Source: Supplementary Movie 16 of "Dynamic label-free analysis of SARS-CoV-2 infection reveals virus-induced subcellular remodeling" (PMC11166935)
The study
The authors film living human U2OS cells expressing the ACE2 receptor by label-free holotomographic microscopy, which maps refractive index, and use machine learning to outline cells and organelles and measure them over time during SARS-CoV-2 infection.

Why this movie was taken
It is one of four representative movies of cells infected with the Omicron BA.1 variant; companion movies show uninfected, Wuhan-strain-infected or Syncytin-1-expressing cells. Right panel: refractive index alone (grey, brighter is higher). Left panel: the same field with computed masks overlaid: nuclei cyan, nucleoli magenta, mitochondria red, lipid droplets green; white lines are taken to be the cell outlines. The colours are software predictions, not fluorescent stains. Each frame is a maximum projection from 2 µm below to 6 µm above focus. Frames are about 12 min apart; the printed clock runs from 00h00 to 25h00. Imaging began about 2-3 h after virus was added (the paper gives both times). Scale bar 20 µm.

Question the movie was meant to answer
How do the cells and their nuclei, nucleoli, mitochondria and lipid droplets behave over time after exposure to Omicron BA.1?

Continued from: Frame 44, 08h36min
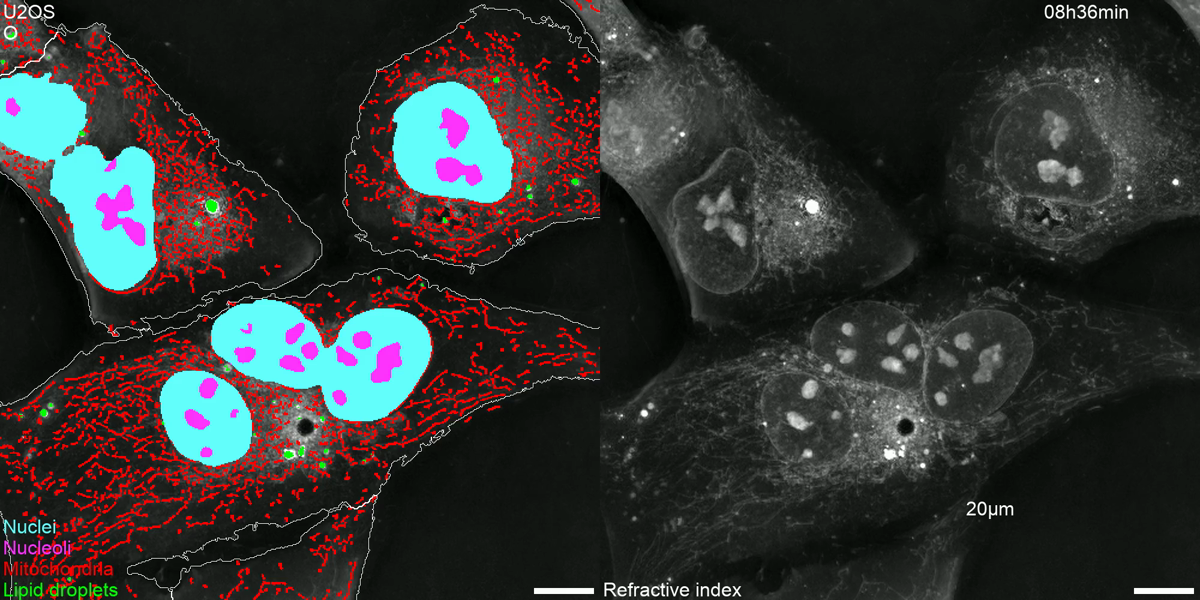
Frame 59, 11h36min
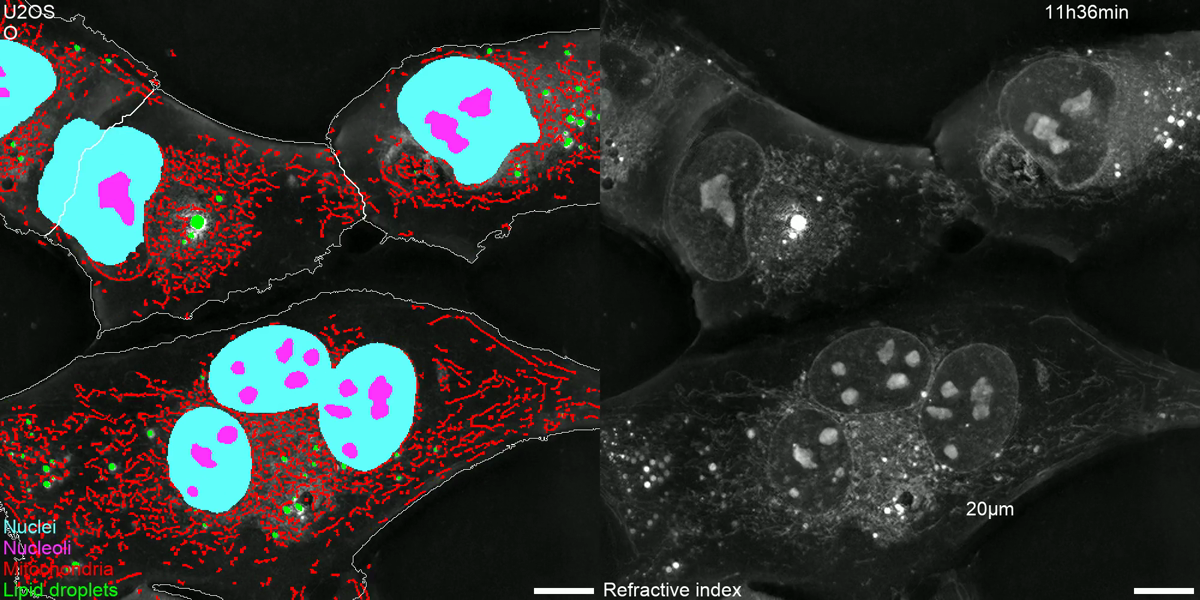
The three-nucleus syncytium has settled. Its nuclei keep a stable arc around a shared centre as mitochondria fill the space between them, probably because they share one microtubule hub. The vacuole shrinks, presumably losing fluid, and lipid droplets gradually increase along the syncytium's left side, from about 4 to 13 by the mask; redistribution or new fat storage would both fit.

The cell below it divides. By 9h48 it has rounded up around dense chromosomes, at 10h00 two chromosome masses stand apart, a furrow splits it by 10h12, and two daughters flatten with re-formed nuclei by 10h36. Cells here can therefore still complete mitosis. From 11h00 no border divides the daughters from the syncytium, but with thin sheets lying over one another this could be overlap as well as fusion.

From 9h24 a border again lies between the left cell and its upper-left neighbour, probably one of the earlier daughters, so these remain separate cells. The left cell rejoins the upper cell at 10h00, and their border persists. The left cell's nucleolar lobes condense into one compact body, in refractive index too, suggesting coalescence; rotation is possible. The upper cell gains visible droplets on its far side.

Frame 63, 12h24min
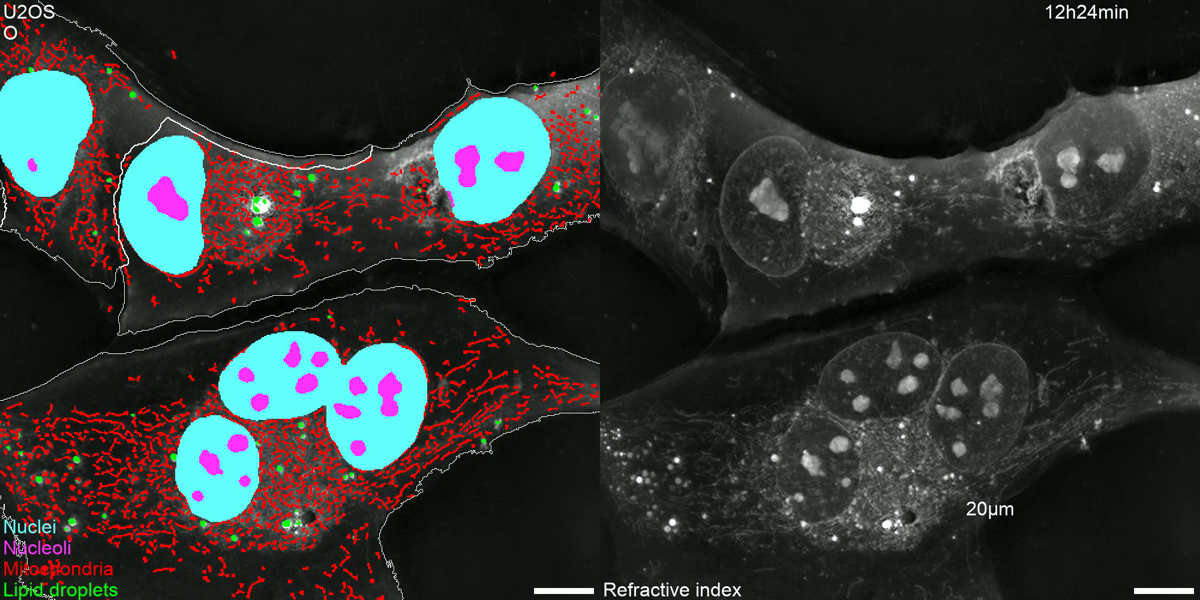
The left and upper cells probably fuse here. Their contact first thins to a narrow neck at 11h48, but by 12h00 no border divides it. The neck then widens, and mitochondria fill a continuous bridge by 12h24. Spike on one cell engaging ACE2 on the other could open and enlarge such a junction. These two have lost a drawn border before, at a tight contact, so overlap remains possible, but this loss lasts three frames and organelles now occupy the bridge.

Their nuclei draw closer, from about 124 to 109 µm, with most of the movement by the left one; shared microtubules or contraction could pull it. The upper cell's folded patch now lies inside the bridge.

The upper-left neighbour presses against the left nucleus but keeps its border, so touching alone does not fuse it. The three-nucleus syncytium holds its arrangement and still shows no border with the cell below. Its nucleoli stay compact.

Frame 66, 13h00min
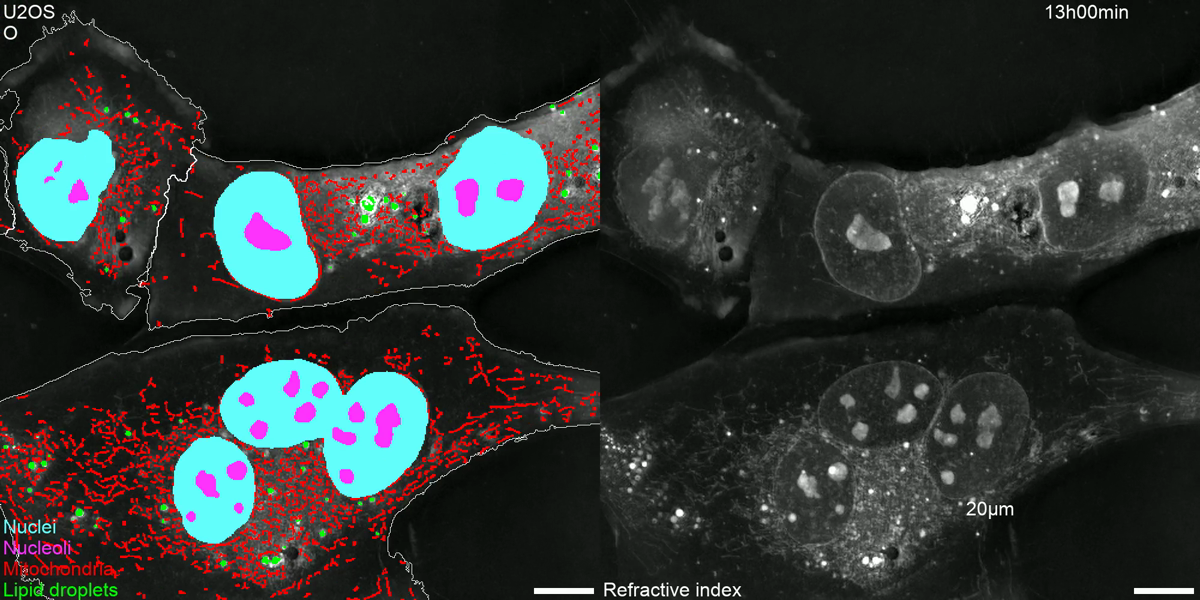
The left and upper cells now behave as one cytoplasm, which strengthens the case for fusion. The left nucleus moves steadily toward the almost stationary upper nucleus, at about 1 µm per minute, cutting their separation from roughly 109 to 76 µm, with no border drawn between them. Its bright droplet cluster travels just as far and comes to rest near the folded patch, while mitochondria crowd between the nuclei and leave a thin, organelle-poor sheet behind. This resembles the earlier gathering in the three-nucleus syncytium. Dynein pulling along merging microtubule arrays is likely, but cortical contraction could add to it.

The upper-left neighbour keeps its border and partly peels away before regaining contact. By 13h00 it has retracted and ruffled, and two fluid-like vacuoles, visible from 12h48, persist. Macropinocytosis or swollen endosomes could explain them.

A border reappears below the three-nucleus syncytium at 12h36 only, so the third cell's fusion remains unproven. That syncytium's nuclei and compact nucleoli barely change.

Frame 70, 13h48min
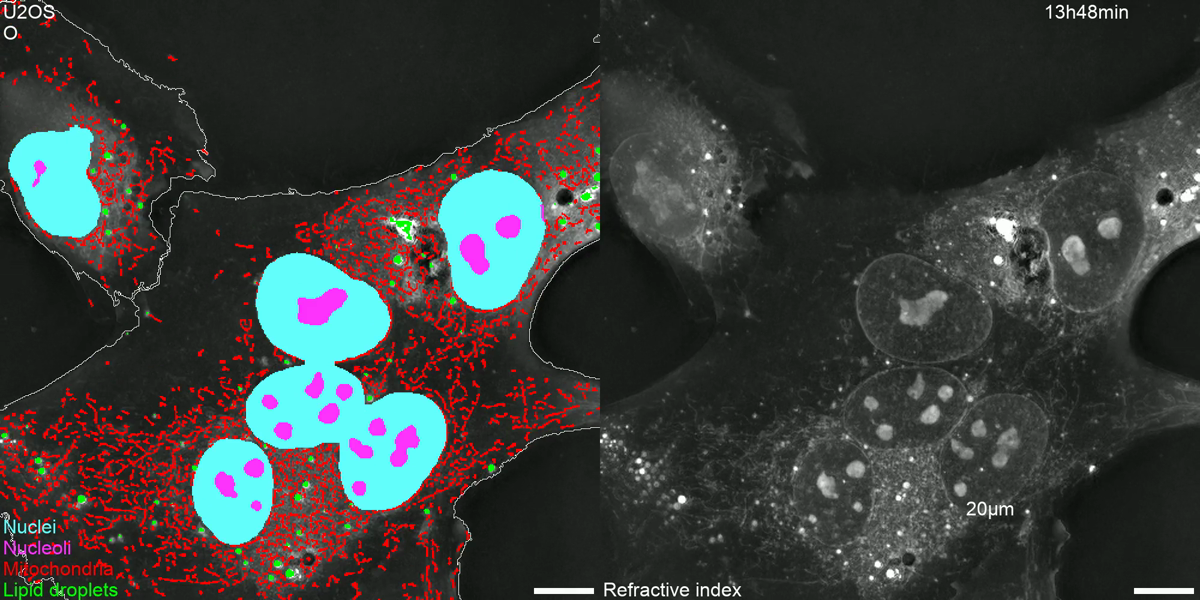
The two syncytia probably fuse with each other, putting at least five nuclei in one cytoplasm. The gap between them closes by 13h12, leaving an irregular border, and by 13h24 no border is drawn. Mitochondria and a few droplets appear in the former gap from then on, while the junction widens and the central opening's edge rounds back. Spike-ACE2 binding across this long contact could open it; overlapping sheets remain possible, but three borderless frames and organelle mixing argue for fusion.

The left nucleus then turns from the upper nucleus toward the trio, travelling about 30 µm across the former border to touch the trio's top nucleus by 13h48. The upper nucleus follows by about 16 µm, whereas the trio moves less. Dynein pulling toward the trio's established microtubule hub would explain this, perhaps with contraction. The touching nuclei merge only in the mask; refractive index shows separate envelopes and compact nucleoli.

The upper-left neighbour stays bordered, and its two large vacuoles give way to several small ones.

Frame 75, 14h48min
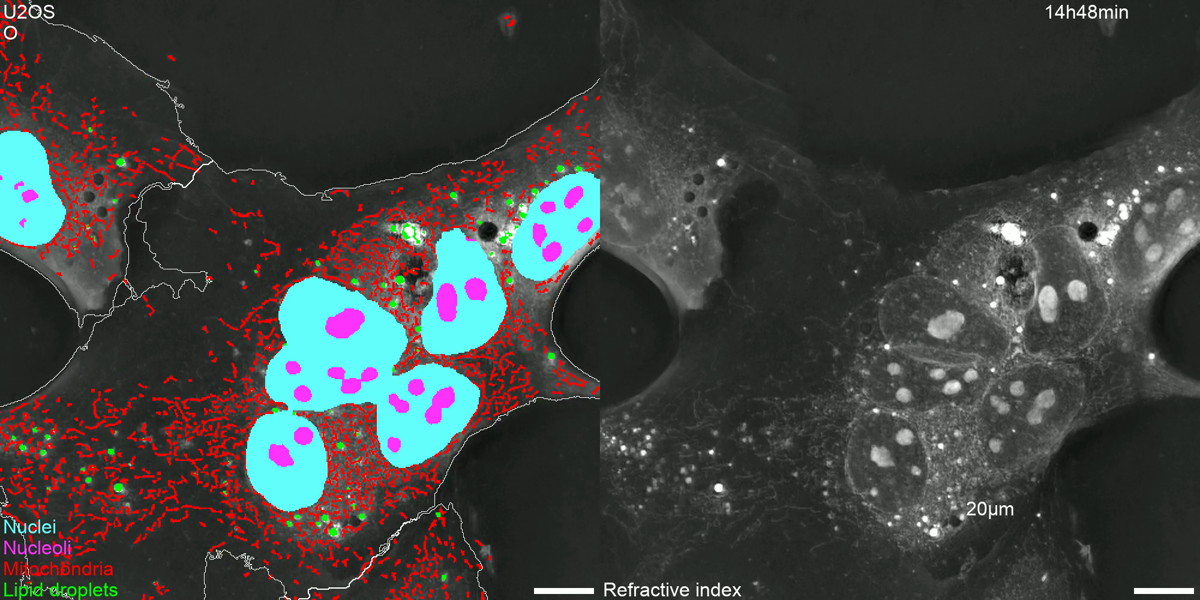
The syncytium keeps pulling its nuclei together, and it has probably gained a sixth. That nucleus, with four compact nucleoli, enters behind the upper nucleus from 14h00 and follows it inward, while a vacuole and droplets beside it move nearly 30 µm the same way. No border separates it from the rest, so its cell probably fused out of view, though overlap remains possible.

The trio now moves too, by about 14-20 µm toward the descending upper nucleus, whose distance from the trio's right nucleus falls from roughly 77 to 43 µm. This mutual approach suggests microtubule arrays merging into a common centre, perhaps the dense focus between the nuclei; contraction may help. The left nucleus flattens against the trio's top nucleus, probably under compression, but dense envelopes still separate them and nucleoli stay compact.

The upper-left neighbour spreads back against the syncytium, still bordered. A border reappears below the trio at 14h36 and persists, which favours overlap rather than fusion for the cell there.

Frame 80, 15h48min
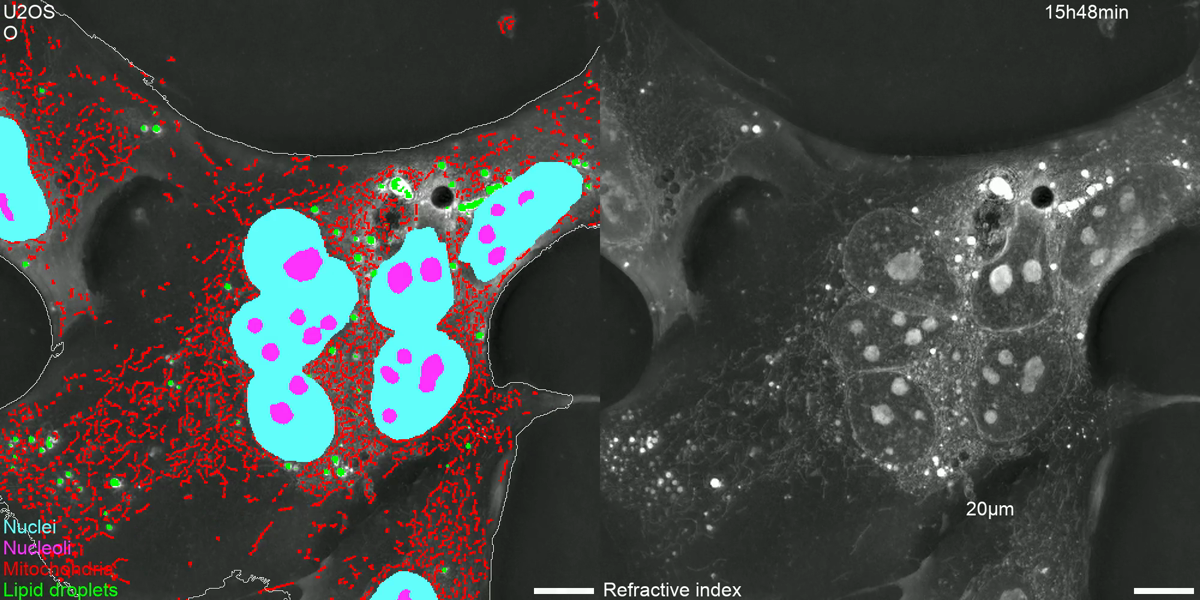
The syncytium's gathered nuclei shift together by about 10-24 µm toward the upper-left neighbour, whose own nucleus barely moves, and the vacuole and droplets travel with them. Shared microtubules probably carry them as a group, perhaps with contraction. They also rearrange: the right nucleus separates from the trio's top nucleus and abuts the upper one, leaving two columns flanking a strip of mitochondria. The flattened left nucleus rounds up, suggesting less compression. The right nucleus's long nucleolus and the upper nucleus's larger one also grow rounder.

The upper-left neighbour spreads over the syncytium without clear fusion. Its drawn border breaks up at 15h00 and is absent from 15h12, the notch at their junction smooths into one arc, and mitochondria are drawn across the boundary. Yet in refractive index its dense edge persists throughout, with a dark rim beyond it, as expected of a cell lying over or beside a thin sheet.

The cell below brings its nucleus into view at 15h36. Its border disappears only at 15h48, too briefly to establish fusion, given earlier reappearances.

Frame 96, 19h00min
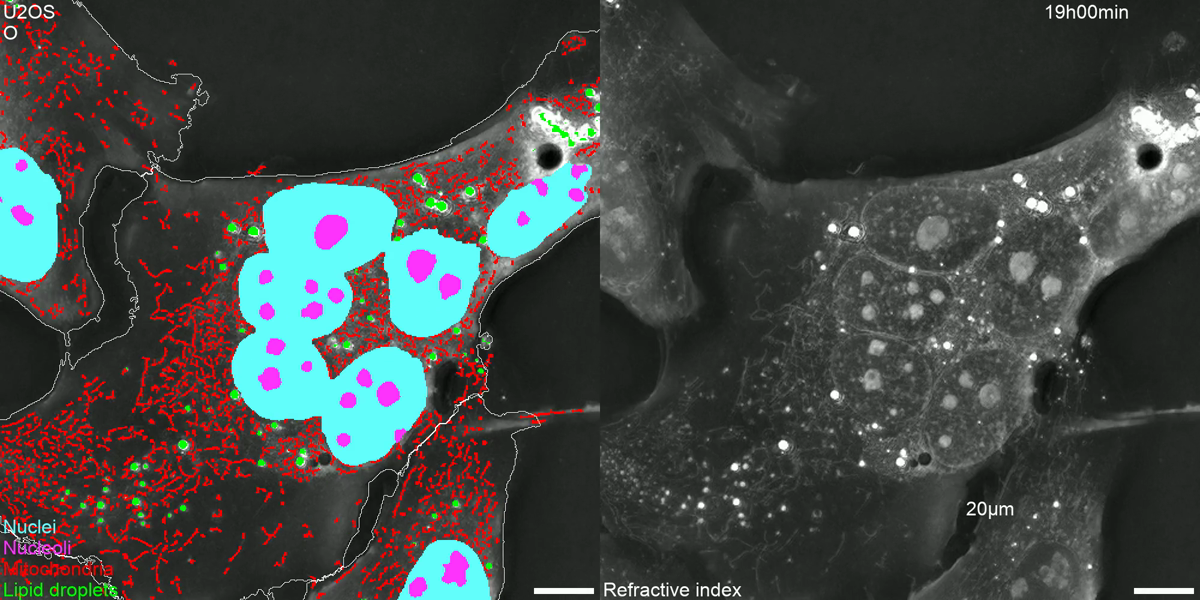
The syncytium consolidates at its core while its neighbours stay outside. By 16h24 a cleft and a border separate the upper-left neighbour, which retracts with its own nucleus and keeps only a narrow contact by 19h00, leaving about six nuclei in the syncytium. The cell below has a persistent border again from 17h12.

Five nuclei reorganise from two columns into a ring. The right nucleus leaves the upper one and shifts about 16 µm to abut the bottom nucleus by 18h00, enclosing mitochondria and droplets. A shared microtubule centre would explain this, with crowding and contraction contributing. Meanwhile the vacuole and bright droplet cluster creep about 38 µm outward past the sixth nucleus, which stays outside the ring, so inward transport is not universal.

The folded patch loosens and fades as the upper nucleus loses its notch, supporting local pressure. The top nucleus broadens, probably by flattening, although swelling is possible. Nucleoli become rounder: the right nucleus's long one contracts into a smaller, nearly round body, as a liquid-like droplet would if its internal activity fell, though turning could also shorten its outline.

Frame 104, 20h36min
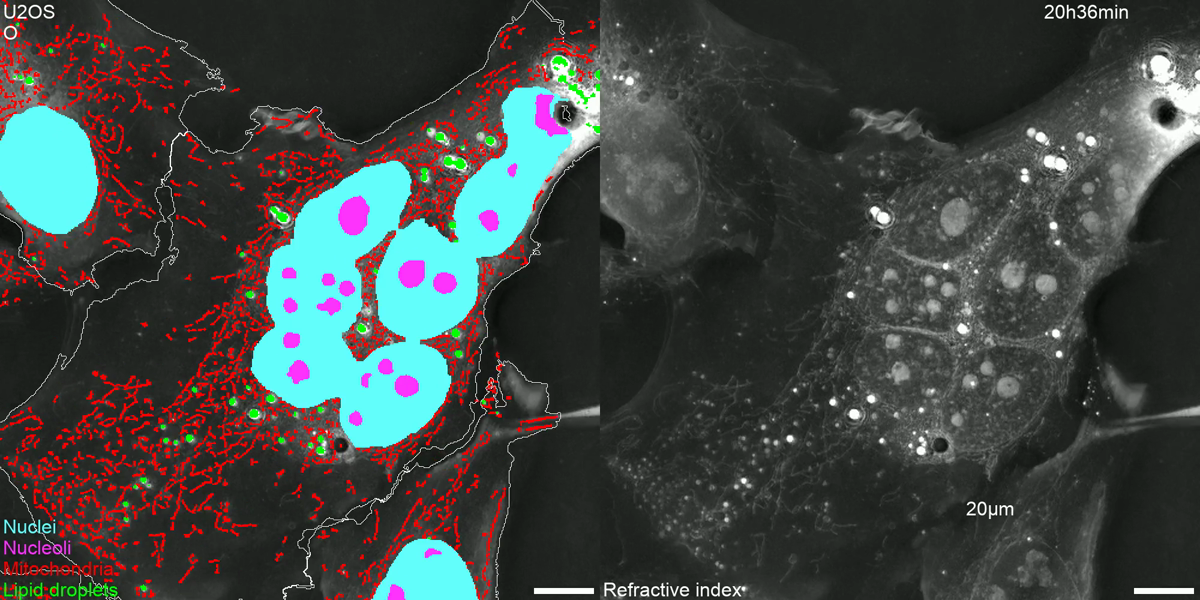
The syncytium packs its nuclei more tightly and draws in the one that had stayed outside. Until 20h00 the sixth nucleus barely moves, then by 20h36 it shifts about 10 µm to lie against the upper nucleus. The ring's left-hand nuclei move about 8 µm toward the nearly stationary upper nucleus, narrowing the mitochondria-filled centre. Dynein pulling along shared microtubules is likely, with contraction possible. The dense seams between nuclei sharpen and straighten, as expected for envelopes pressed together. The nucleus mask's extension to the big vacuole shows no clear seventh nucleus in refractive index. That vacuole and its droplets continue outward by another 15 µm or so.

The upper-left neighbour re-advances, touches the syncytium along a border at 19h36, partly withdraws, then regains contact without fusing. Contact alone is therefore insufficient. The syncytium's upper margin protrudes from 20h00 and ruffles by 20h36, so its actin machinery probably remains active. Its nucleoli stay compact; the neighbour's disappear only from the mask.

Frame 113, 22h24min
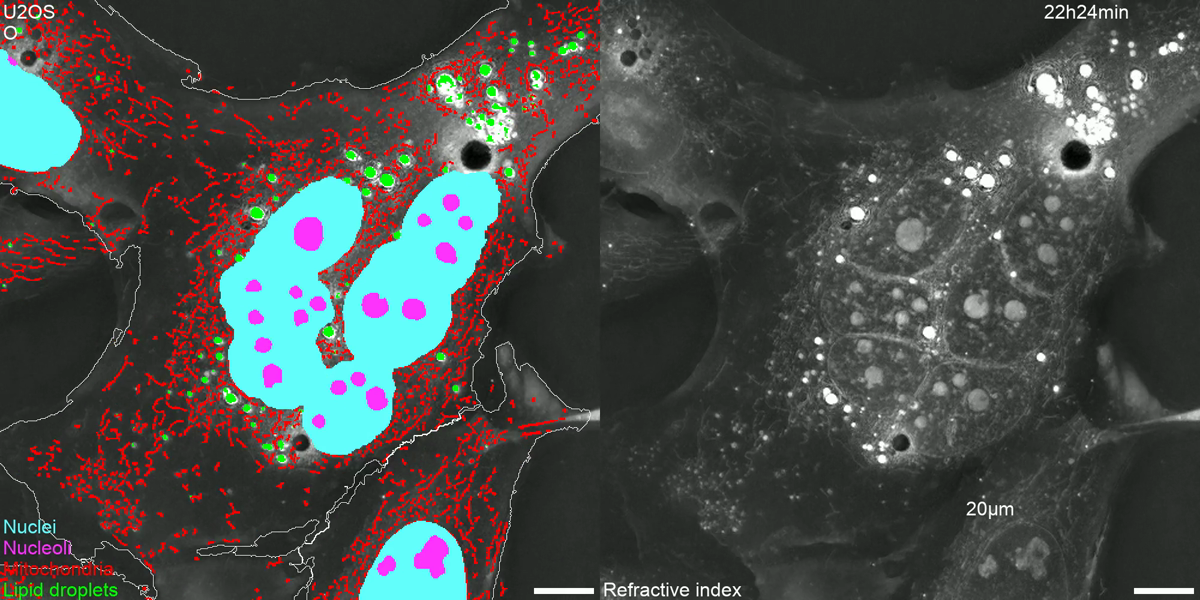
The syncytium carries its nuclei as one packed group away from its right-hand attachment, about 9-18 µm, while that attachment barely shifts. The upper nucleus closes on the bottom one and the sixth stays pressed against it, so a shared microtubule array, aided by contraction, probably still holds them. Dense seams persist, the top one curving as if its nucleus indents the next. The big vacuole and droplets reverse, steadily travelling about 32 µm back to the sixth nucleus, so their outward movement was temporary; the vacuole also widens by about a quarter, probably by taking in fluid or merging. That nucleus again shows four compact nucleoli.

The upper margin stops ruffling after 21h12 and spreads as a smooth, thin sheet. The bright droplet mass resolves into separate droplets, probably because the region flattens; new fat storage is possible. At the lower left, droplets and mitochondria thin out, suggesting withdrawal toward the core.

By 22h24 no border divides the upper-left neighbour, but its nucleus moves away. Given earlier reappearances, overlap remains as likely as fusion. The cell below stays bordered.

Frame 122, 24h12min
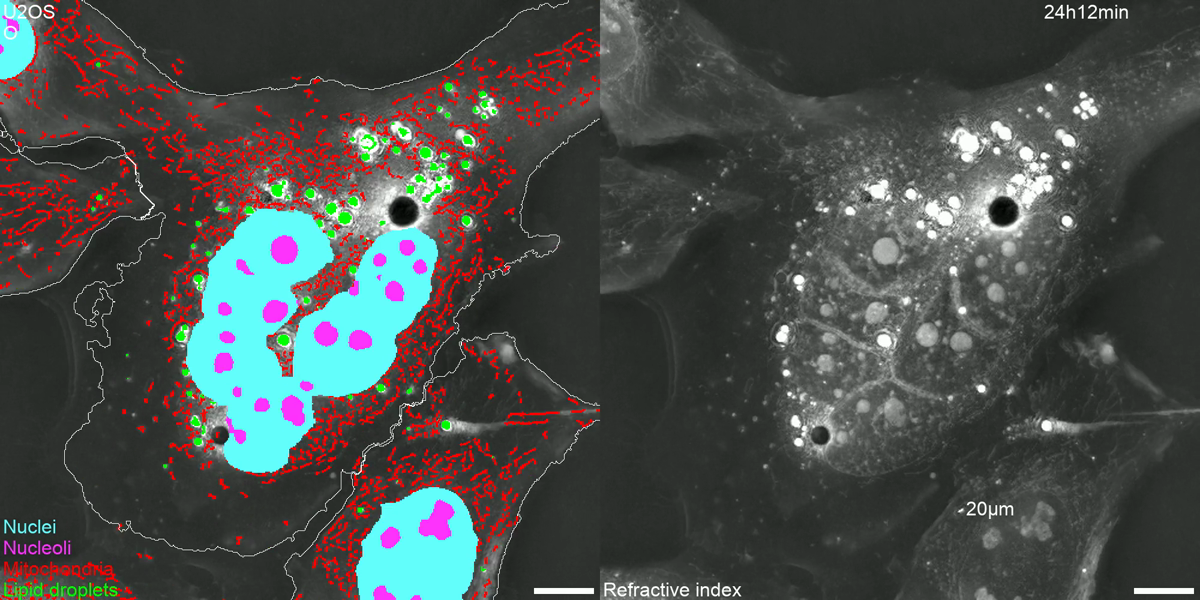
The syncytium keeps carrying its six nuclei as one group, now turning as it goes. Top nuclei shift about 10 µm, upper and sixth nuclei about 20 µm, and the bottom nucleus with its small vacuole nearly 30 µm, mostly after 23h12. The big vacuole and droplets move inward steadily by about 30 µm, gathering over the nuclei. Shared microtubules, pulled by dynein and helped by contraction, probably link them.

The lower-left territory empties of mitochondria by 23h36, leaving a thin sheet whose edge has retracted, while a gap opens along part of the border with the cell below.

Nucleoli coalesce in two nuclei, in refractive index too. In the middle-left nucleus three draw together and become one larger body by 24h12, and in the bottom nucleus a small one meets the largest by 23h36 and stays joined to it. This is expected of liquid-like nucleoli; elsewhere they stay compact.

The upper-left neighbour's nucleus moves about 25 µm farther away, and a border returns briefly at 23h36, favouring overlap over fusion. Another cell on the left advances to touch the syncytium but keeps a border at 24h12.

